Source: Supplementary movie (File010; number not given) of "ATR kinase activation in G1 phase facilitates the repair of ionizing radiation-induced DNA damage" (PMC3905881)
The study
The authors use selective, reversible inhibitors of the DNA damage kinase ATR in human cancer cell lines to ask what ATR does after ionizing radiation, and at which stages of the cell cycle.

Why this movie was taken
To follow ATR and cell cycle stage together in single living cells. An asynchronous population of U2OS cells stably expressing GFP-tagged ATR (green) was transduced with a virus carrying Cdt1-RFP (red), a reporter that accumulates in G1 phase and is degraded in early S phase. Nuclei with both signals can look orange or yellow. The text describes cells given 10 Gy and then monitored for about a day on a Nikon A1 microscope with a 60× objective; the file has no caption of its own, so the treatment and exact times here are inferred. Single merged panel, 99 frames, no printed clock or scale bar; frame interval not stated.

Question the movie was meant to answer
How is GFP-ATR distributed in individual cells after irradiation, and what does the Cdt1-RFP signal in those same cells do over time?

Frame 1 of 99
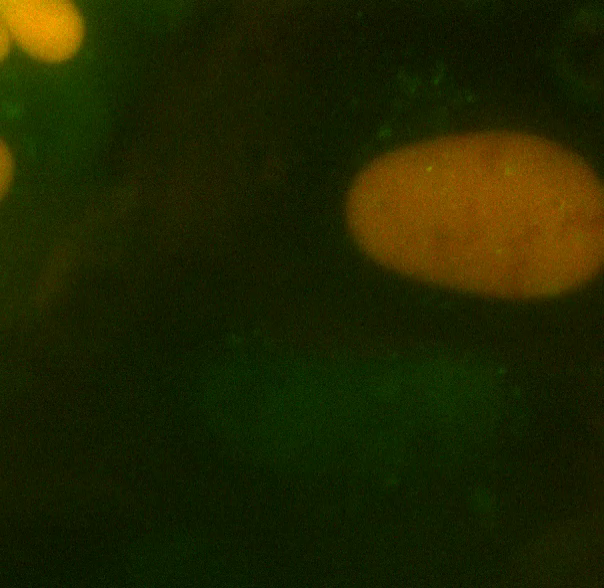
These human osteosarcoma cells carry two reporters that together relate a DNA damage kinase to cell cycle stage. ATR, with its partner ATRIP, is known to bind RPA-coated single-stranded DNA, which forms at stalled forks and where broken ends are resected. Resection is strongest in S and G2, so after radiation ATR would be expected to gather into nuclear foci mainly in those phases. Cdt1-RFP builds up in G1, when origins are licensed, and is destroyed by ubiquitin-dependent proteolysis as S phase begins. The movie can therefore show whether ATR regroups as a cell leaves G1.

At the start, the large oval nucleus holds plenty of Cdt1-RFP, which places that cell in G1, or at the latest on the verge of S. Its GFP-ATR is mostly spread through the nucleoplasm, with only a few small puncta, so most of the ATR is not concentrated at damage sites; one frame cannot say whether those puncta mark lesions. The nuclei at the far corner and edge also carry both signals. The neighbouring cell below shows only faint, diffuse GFP and no evident Cdt1-RFP: it may be in S or G2, untransduced, or out of focus. Specks beside the large nucleus lie in cytoplasm and are probably vesicles or autofluorescence.

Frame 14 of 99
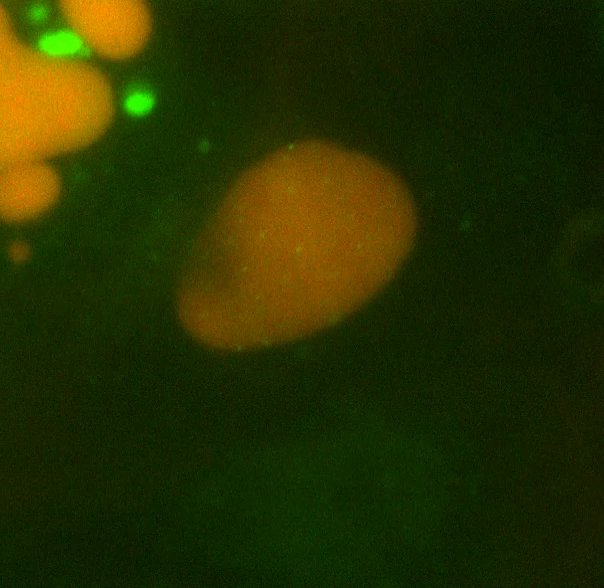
The large-nucleus cell is still in G1, or at most at the edge of S: it retains strong Cdt1-RFP, so the proteolysis that clears Cdt1 at replication onset has not visibly begun. GFP-ATR remains mostly nucleoplasmic. The scattered puncta vary from frame to frame, without a sustained rise beyond what focus could explain, so there is no clear mass recruitment. If the cell was irradiated, limited resection in G1 could explain this.

The nucleus shifts and turns toward its neighbour and becomes notched on the facing side. Both reporters dim at the notch, suggesting a thinned or folded region, probably shaped by cytoskeletal forces or crowding.

The corner "nuclei" noted earlier now look more like unequal lobes and micronuclei of one cell, probably the product of a failed or faulty mitosis. All retain Cdt1-RFP. The intense GFP-channel bodies between them lack Cdt1-RFP and lie outside the lobes, so they are probably cytoplasmic aggregates or autofluorescent lysosomes, not repair foci.

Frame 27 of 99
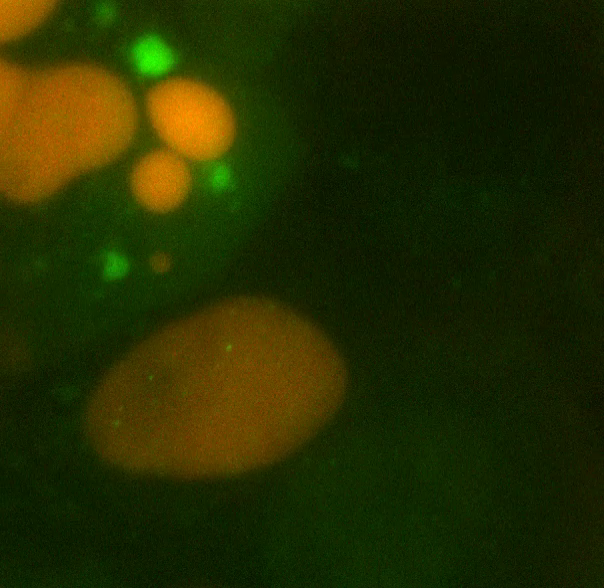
The large-nucleus cell is still in G1, or at most at the S boundary: its Cdt1-RFP has dimmed by roughly a quarter but not collapsed, and GFP-ATR dims in step with it, so selective Cdt1 proteolysis is not yet evident. Bleaching is an unlikely cause, because the small nucleus of the neighbouring cell keeps both signals. The nucleus widens only slightly, which leaves a change of focus, or falling levels of both proteins, as better explanations. Most ATR remains nucleoplasmic. The few puncta now visible are fewer, with one or two more distinct, so there is still no broad recruitment to resected damage.

The main change is mechanical. The lobed cell moves inward, its faintly GFP-positive cytoplasm spreading ahead of its nuclei, while the large nucleus retreats. The large nucleus first becomes kidney-shaped on the side facing that cell, then recovers a smooth oval. This reversibility fits an elastic, lamina-supported nucleus deformed by crowding or its own cytoskeleton; the forces themselves are not visible.

Two rounded bodies now stand clear of the lobed cell's main nucleus, supporting separate small nuclei, each retaining Cdt1-RFP. The intense GFP bodies change position around them, which favours mobile cytoplasmic aggregates or vesicles.

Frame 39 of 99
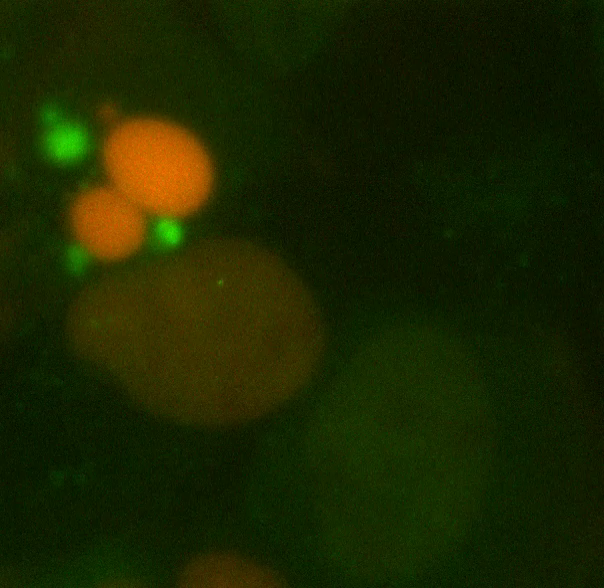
The large-nucleus cell may be starting to leave G1: its Cdt1-RFP falls by about 40%, somewhat more than its GFP-ATR, while the small nuclei beside it stay strongly Cdt1-positive. The nucleus spreads by only a few per cent, so flattening cannot account for much of this, and early Cdt1 proteolysis becomes plausible, although the parallel GFP loss still allows for focus. ATR has not regrouped: one punctum near the nuclear edge persists throughout, so it is probably a real structure, perhaps a lasting lesion or nuclear body.

The two small nuclei enlarge and move toward the large nucleus as the lobed main nucleus leaves view. They are therefore not connected to it, and a shared cell is less certain. Their GFP-ATR drops relative to Cdt1-RFP, perhaps through altered import or retention, or GFP bleaching. The large nucleus bulges and narrows beside them, again suggesting mechanical deformation.

The lower neighbour's nucleus becomes clearer, with diffuse GFP-ATR and no clear foci, and it begins to accumulate Cdt1-RFP. The signal is at background level at first, then rises weakly but steadily over the second half of the interval, faster than GFP-ATR. The cell therefore carries the reporter, and its earlier lack of signal probably meant S phase, G2 or not-yet-expressed virus. A different Cdt1-positive nucleus also enters view beyond this pair, at the lower edge of the field.

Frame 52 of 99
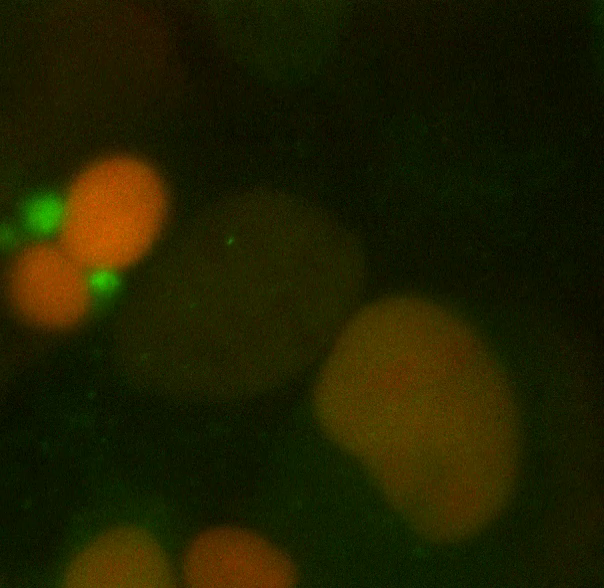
The two neighbouring cells now diverge in Cdt1-RFP. The large nucleus keeps losing it gradually, roughly halving over the interval, which makes S-phase entry more likely, but its GFP-ATR falls too, so proteolysis is not proven. The persistent punctum stays sharp, so the focal plane still cuts this nucleus; a shallower slice could still dim both signals. Apart from that spot and a few faint puncta, ATR has not regrouped.

The lower neighbour gains Cdt1-RFP several-fold, while GFP-ATR only about doubles, so focus alone cannot explain the shift. Its nucleus stays intact, with no visible mitosis. It may be rebuilding Cdt1 after S phase: a Cdt1 reporter sensitive to the CRL4-Cdt2 ligase is known to reaccumulate at the start of G2 [PMC7614657]. It may instead be entering a G1-like state without dividing, as some damaged G2 cells do, or expressing the virus late. Patches poorer in GFP-ATR are probably nucleoli. Its nucleus also becomes indented on one side.

The small nuclei beside the large nucleus remain strongly Cdt1-positive. A second, separate pair of Cdt1-positive nuclei now lies at the lower edge of the field, so at least two groups of small nuclei are present at once.

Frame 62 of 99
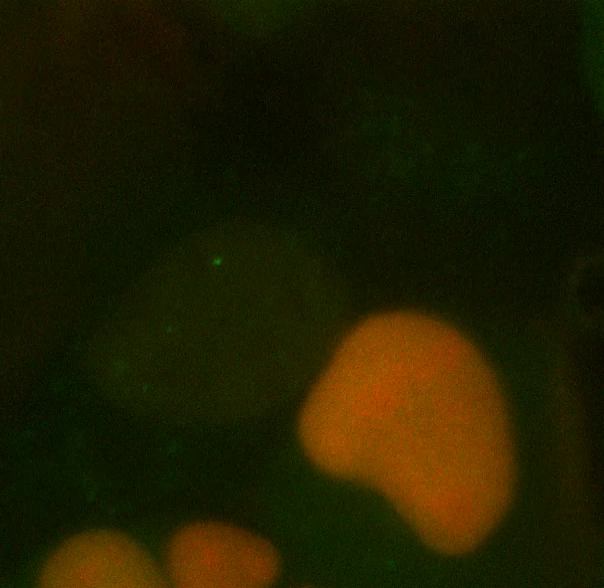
The two neighbouring nuclei keep moving in opposite cell-cycle directions. The lower cell steadily accumulates Cdt1-RFP, far faster than GFP-ATR, and its nucleus stays whole throughout. With no division seen, this strengthens either Cdt1 rebuilding in G2 or mitotic bypass into a G1-like state, in which renewed APC/C-Cdh1 activity would remove the ligase that destroys some Cdt1 reporters; late viral expression remains possible. In another human cell line, G2 damage was followed by slow geminin loss and Cdt1 accumulation without mitosis [PMC12316910]. The lower cell's ATR stays diffuse, without clear foci, while its indentation deepens.

The large nucleus fades further, leaving little Cdt1-RFP, about a sixth of its early level. That fits S-phase entry. Its speed is a weak guide, because different Cdt1 reporters answer to different ligases, but it is slow: a nucleus in the study's companion movie lost Cdt1-RFP down to background roughly twice as fast per frame, if the frame intervals match. Waning viral expression or focus could therefore contribute here. Its main ATR punctum persists with fainter companions, perhaps lasting lesions or nuclear bodies, yet ATR shows no broad regrouping as Cdt1 falls.

The small nuclei beside the large nucleus move out of view together with the intense GFP bodies, supporting a shared cell.

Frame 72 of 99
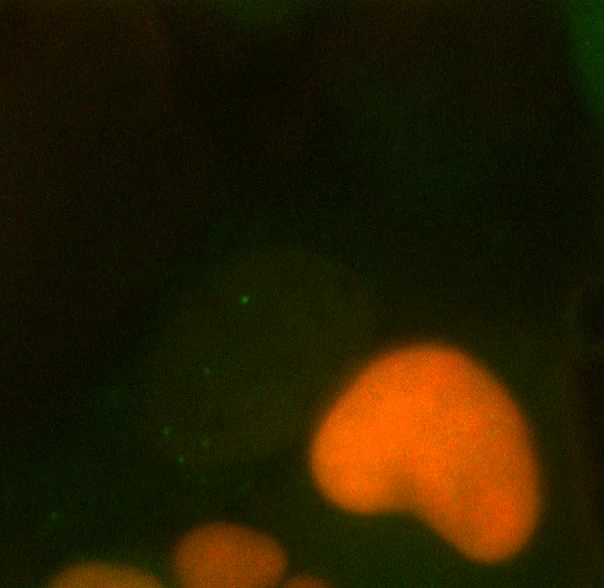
The lower cell is still making Cdt1-RFP faster than it destroys it: the signal climbs right through the interval, reaching the display limit in its brightest parts by the end. The small nuclei at the lower edge of the field brighten only slightly, so this is a change within the cell rather than in the illumination. GFP-ATR rises far less and forms no clear foci. The nucleus never rounds up or divides, which still fits G2 accumulation or mitotic bypass into a G1-like state, though late viral expression is not excluded. Its notch deepens, and both reporters dim beside it, probably where the nucleus is thinned or folded.

The large nucleus stays nearly empty of Cdt1-RFP, which has stopped falling and settles at a low floor. Its main ATR punctum travels with it, as expected of a nuclear structure; a few fainter spots near the lower edge become clearer, but focus may explain this and some may be cytoplasmic. There is no broad ATR regrouping.

The lower-edge nuclei form a group of their own, distinct from the small nuclei that moved away with the intense GFP bodies. A third, smaller body now appears beside the two, so this cell may also have a fragmented nucleus, or several cells may meet there.

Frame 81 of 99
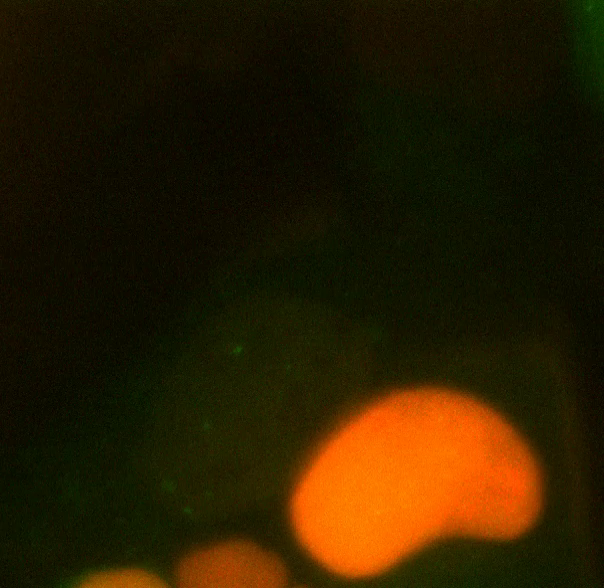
The lower cell keeps a very high Cdt1-RFP level with no sign of replication-linked destruction, so it stays in a prolonged Cdt1-stable state. Its signal is at the display limit through most of the nucleus, so a plateau and a continuing rise cannot be told apart. GFP-ATR increases modestly, mostly in the expanding lobe, and remains diffuse; synthesis, nuclear thickness or focus could explain that. With no rounding or division, G2 accumulation and mitotic bypass both remain open.

This nucleus also remodels: one lobe shortens, the other broadens, and the deep notch relaxes into a shallow concavity while the dim zone beside it shrinks. That supports reversible thinning or folding under mechanical load over local loss of either protein.

The large nucleus holds only a low level of Cdt1-RFP, but the long decline is over, and the signal may be edging upward by the end; glow from the bright neighbour makes so small a change uncertain. Its main ATR punctum and several fainter ones move with it and roughly keep their spacing, which favours nuclear or closely perinuclear structures over free cytoplasmic vesicles. The main punctum blurs at the end, probably from focus or motion, and ATR still does not regroup broadly.

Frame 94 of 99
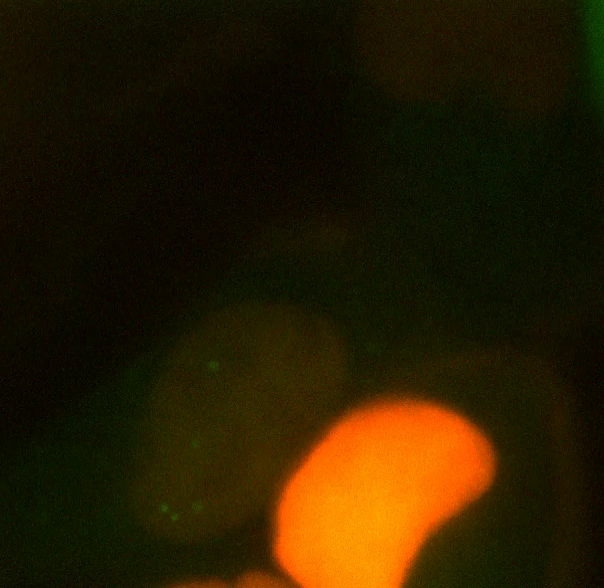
The large nucleus is rebuilding Cdt1-RFP while the lower cell keeps its high level. Its Cdt1 signal climbs steadily through the whole interval, by roughly three quarters, about twice the proportional rise in GFP-ATR. A thicker nucleus or better focus could explain the part the two reporters share, but not the shift toward Cdt1, and the nuclear outline hardly changes in area. Glow from the bright neighbour is not the source, because the cytoplasm around the nucleus brightens little. Having lost Cdt1 earlier without dividing, this cell may now be passing from S into G2, if its reporter reaccumulates there as CRL4-Cdt2-sensitive ones do [PMC7614657]; renewed viral expression is the alternative. The clearer outline encloses the main ATR punctum, a second one and a small cluster near one end. This strengthens a nuclear location, although spots above or below the nucleus cannot be excluded. They are few and do not spread, so ATR shows no mass recruitment.

The lower nucleus slides partly out of view, undivided. Its GFP-ATR brightens in the main body while the narrower lobe lags. With Cdt1-RFP saturated, this shift in balance need not mean Cdt1 loss; greater thickness or more ATR could explain it. No distinct foci form.

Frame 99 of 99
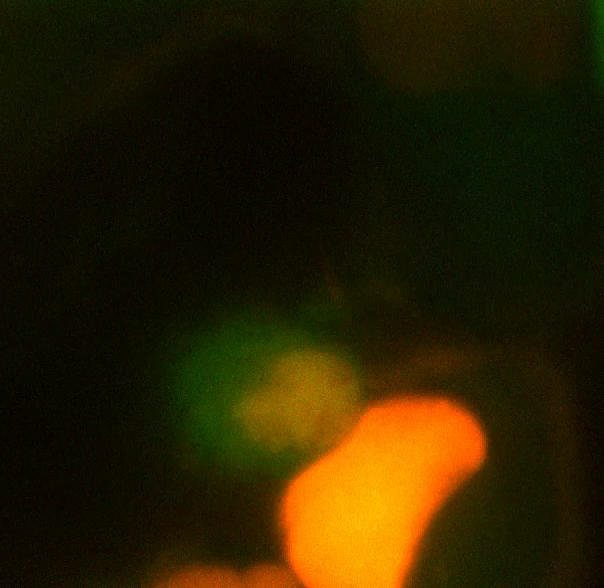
The large-nucleus cell abruptly rounds up, either entering mitosis or dying. Its Cdt1-RFP is still climbing, faster than GFP-ATR, before the cell changes shape. One frame before the end the nucleus shrinks by about a fifth and its Cdt1-RFP becomes uneven, which could be early chromatin condensation or a collapsing nucleus, while the cytoplasm draws in. In the last frame the cell is a compact ball, with a small off-centre nucleus inside GFP-bright cytoplasm. Fine strands nearby may be retraction fibres. The sudden brightening is probably mainly packing into a thicker, smaller body, because the summed nuclear Cdt1 signal hardly changes as the nucleus first contracts.

Mitosis would fit a cell that lost Cdt1 in S and rebuilt it in G2, but chromosomes are not labelled and no division is seen. Cdt1-RFP is still confined to a bounded, irregular body rather than spread through the cell, which fits an intact envelope before breakdown or a shrunken, dying nucleus equally well. The ATR puncta are still distinct during the contraction and are no longer resolved once the cell has rounded; rounding out of focus could hide them.

The lower nucleus becomes indented where it faces the rounded cell, suggesting mechanical pressure. It stays Cdt1-high and undivided, without ATR foci.

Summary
ATR, with ATRIP, is known to bind RPA-coated single-stranded DNA at stalled forks and resected breaks. Cdt1-RFP builds up in G1 and is destroyed as S phase begins. Two neighbouring cells followed opposite courses. The large-nucleus cell began Cdt1-high, faded gradually from about frame 13, at first in step with GFP-ATR and from about frame 30 faster than it, and reached a floor near a seventh of its early level in frames 64–73. S-phase entry is likely but unproven. Cdt1 then rose again from about frame 80, more than doubling by frame 97, and at frame 99 the cell rounded up, entering mitosis or dying. Its ATR stayed mostly nucleoplasmic with a few puncta.

The lower cell had no detectable Cdt1-RFP at first, began accumulating it at about frames 32–39, and reached the display limit by about frame 73 without visibly dividing. Two separate groups of small nuclei were Cdt1-positive: one lay beside intense GFP bodies and left by frame 56, the other stayed at the lower edge from about frame 33. Nuclei also indented and recovered, consistent with elastic deformation. If the movie spans about a day, frames are roughly 15 minutes apart, but this is a guess.

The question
The movie answers it partly. Most GFP-ATR is diffuse, but a few puncta occur in the large nucleus while Cdt1-RFP is high (frames 1–27), so small ATR assemblies can be present in an apparent G1 cell. Puncta remain after Cdt1 falls (frames 62–81) and as it returns (frames 84–98), without mass regrouping; fading nucleoplasmic GFP makes them stand out more. The lower cell gains Cdt1-RFP without distinct ATR foci, although bright diffuse signal could hide small ones. In the companion movie, a nucleus that loses Cdt1-RFP to background shows around a dozen small ATR puncta during the loss and a few larger ones long after, so the reporter can show more regrouping than it does here. No unirradiated control, damage marker or confirmed treatment time is shown, so the puncta cannot be assigned to radiation, and two well-followed cells cannot establish a cell-cycle rule.

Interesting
1. Both cells gain Cdt1-RFP without a preceding visible mitosis (lower cell from about frame 32, large nucleus from about frame 80). CRL4-Cdt2-sensitive Cdt1 reporters reaccumulate at the start of G2 [PMC7614657], whereas the original Fucci Cdt1 fragment answers to SCF-Skp2 [PMC10958192]; which kind was used here is not stated. The lower cell may be held in G2, or may have bypassed mitosis into a tetraploid G1-like state, as damaged G2 cells of another line do [PMC12316910]; late viral expression is the rival. The rise is certain, its cause is not. Geminin and PCNA reporters, with DNA content measured afterwards, would separate these.

2. An ATR punctum persists in the large nucleus from about frame 25 to 98 as Cdt1 falls and returns. It may be a lasting lesion, or a telomere in a PML body, since U2OS cells maintain telomeres by recombination. Persistence is fairly sure, identity speculative. Co-imaging RPA, 53BP1, TRF2 and PML, with and without irradiation, would test it.

3. The small, clustered nuclei beside the large nucleus keep Cdt1-RFP until they leave (by frame 56), and intense GFP bodies without Cdt1 move with them. A faulty earlier mitosis may have fragmented the nucleus, and the bodies may be aggregates or lysosomes. I am moderately sure of fragmentation, less of the bodies. Lamin, DNA and LAMP1 labelling would test both.

